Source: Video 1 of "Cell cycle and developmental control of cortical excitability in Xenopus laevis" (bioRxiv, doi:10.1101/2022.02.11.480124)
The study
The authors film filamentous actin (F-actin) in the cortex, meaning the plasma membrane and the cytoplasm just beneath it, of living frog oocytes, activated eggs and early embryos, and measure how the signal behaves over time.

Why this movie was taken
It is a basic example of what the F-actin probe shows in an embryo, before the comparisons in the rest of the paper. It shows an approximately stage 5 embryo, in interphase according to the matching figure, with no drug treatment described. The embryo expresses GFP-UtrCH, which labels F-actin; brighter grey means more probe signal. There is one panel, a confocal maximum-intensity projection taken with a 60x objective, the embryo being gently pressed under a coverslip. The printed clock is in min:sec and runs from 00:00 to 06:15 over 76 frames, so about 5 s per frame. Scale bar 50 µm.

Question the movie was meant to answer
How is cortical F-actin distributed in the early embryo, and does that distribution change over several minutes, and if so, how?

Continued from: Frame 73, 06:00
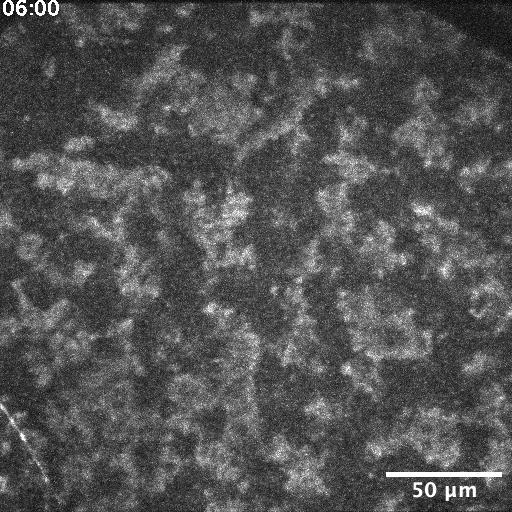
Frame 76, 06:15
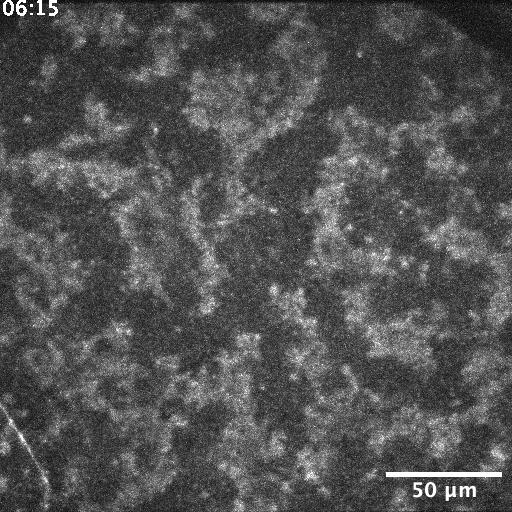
The cortex ends the movie still sending F-actin outward from sites it used before. To the right of the middle, patches fuse into a thick column by 06:10. The column is the left arm of the second U, which moves about 7 µm outward in these 15 s while actin is lost behind it, as the first U's arm did two minutes earlier.

The dense domain near the middle loses its lower right part by 06:10 and thins inside, leaving a short arm and a narrow strand about 55 µm long on its left. Above, the strand that appeared by 06:00 broadens and extends about 15 µm to meet this remnant. The lower-right hole finishes filling, yet its domain already thins at the upper left. The cell border persists and its lower end regains a short, bent stretch.

Over six minutes, then, the interphase cortex oscillates. Most sites fill and empty two or three times, about 115 s apart, but out of step with one another, so the patchiness never disappears. Some crests travel tens of micrometres at about 0.3 µm/s, in no shared direction, and no furrow forms. These are F-actin waves; Rho's role in them is known from other frog embryos and not imaged here.

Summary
The interphase cortex assembles and disassembles F-actin beneath the plasma membrane in a repeating cycle of about two minutes. GFP-UtrCH shows patches and bands around F-actin-poor areas tens of micrometres wide, within what is probably one large blastomere. Nearly every 10 µm site fills and empties two or three times, with peaks about 115 s apart (middle half 110–125 s), so the pattern is largely reversed after 60 s and partly restored after 120 s. The centre is poor at 00:00, 02:10, 04:05 and 06:15 and rich near 01:20, 03:20 and 05:20. Sites keep different phases, so the whole cortex never brightens or dims together. Some crests clearly travel: a ring around a 10 µm hole at 03:20 becomes a U by 03:45, and its left arm spreads until about 05:20 at roughly 0.3 µm/s, before the same site starts again. Other domains fill without a visible front. Only the cell border persists, and no furrow appears. In frog embryos such waves depend on Rho and spread by assembly and disassembly (PMC10918254); neither Rho nor its inhibitors is imaged here.

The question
The movie answers both parts clearly. Cortical F-actin is uneven, in patches, bands and partial rings around poor areas, with a separate line at the probable cell border (00:00). The distribution changes throughout, but in an ordered way: it oscillates locally with a period near two minutes while neighbouring areas run out of step. Phase shifts smoothly over about 10 µm, so crests appear to move at typically 0.2–0.5 µm/s, with no shared direction. Averaged over six minutes the open cortex is nearly even, apart from its dimmer edges, so no patch is a fixed domain. What the movie cannot show is which regulators set the rhythm, or whether each frontless filling is a very fast wave or simultaneous assembly.

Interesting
1. One site right of the middle starts outward-moving fronts repeatedly (03:20–03:45 and 05:30–06:15), about two minutes apart. It may be a local pacemaker, or waves may simply return there by chance. I am confident of the repeat and unsure of its cause. Longer filming of the same site, with a probe for active Rho, would test it.

2. Crests that meet brighten and then vanish. Two join by 03:15 into a dense island that is split by 03:45, and one arm dies against the central domain by about 05:25. This matches mutual cancellation of excitable waves, known in this cortex (PMC10918254), though contraction could help to concentrate the actin. Confidence is moderate, from a few examples; thin strands in general are not collision sites. Imaging Rho and inhibiting myosin II would separate the explanations.

3. Poor areas look broader and sharper after about 04:00. Contrast relative to the mean rises by about a fifth towards 05:00, but the size scale shows no steady trend and 00:00 is as coarse. Wave amplitude may be changing with the cell cycle; confidence is low, because overall signal also falls by about a tenth. Filming whole cell cycles with a membrane marker would test it.

4. The cell border persists while nearby cortex oscillates, yet its beading changes and a lower loop comes and goes (03:10–03:35). Junctional actin may be separately stabilised. Photobleaching actin at the border and in open cortex would test this.

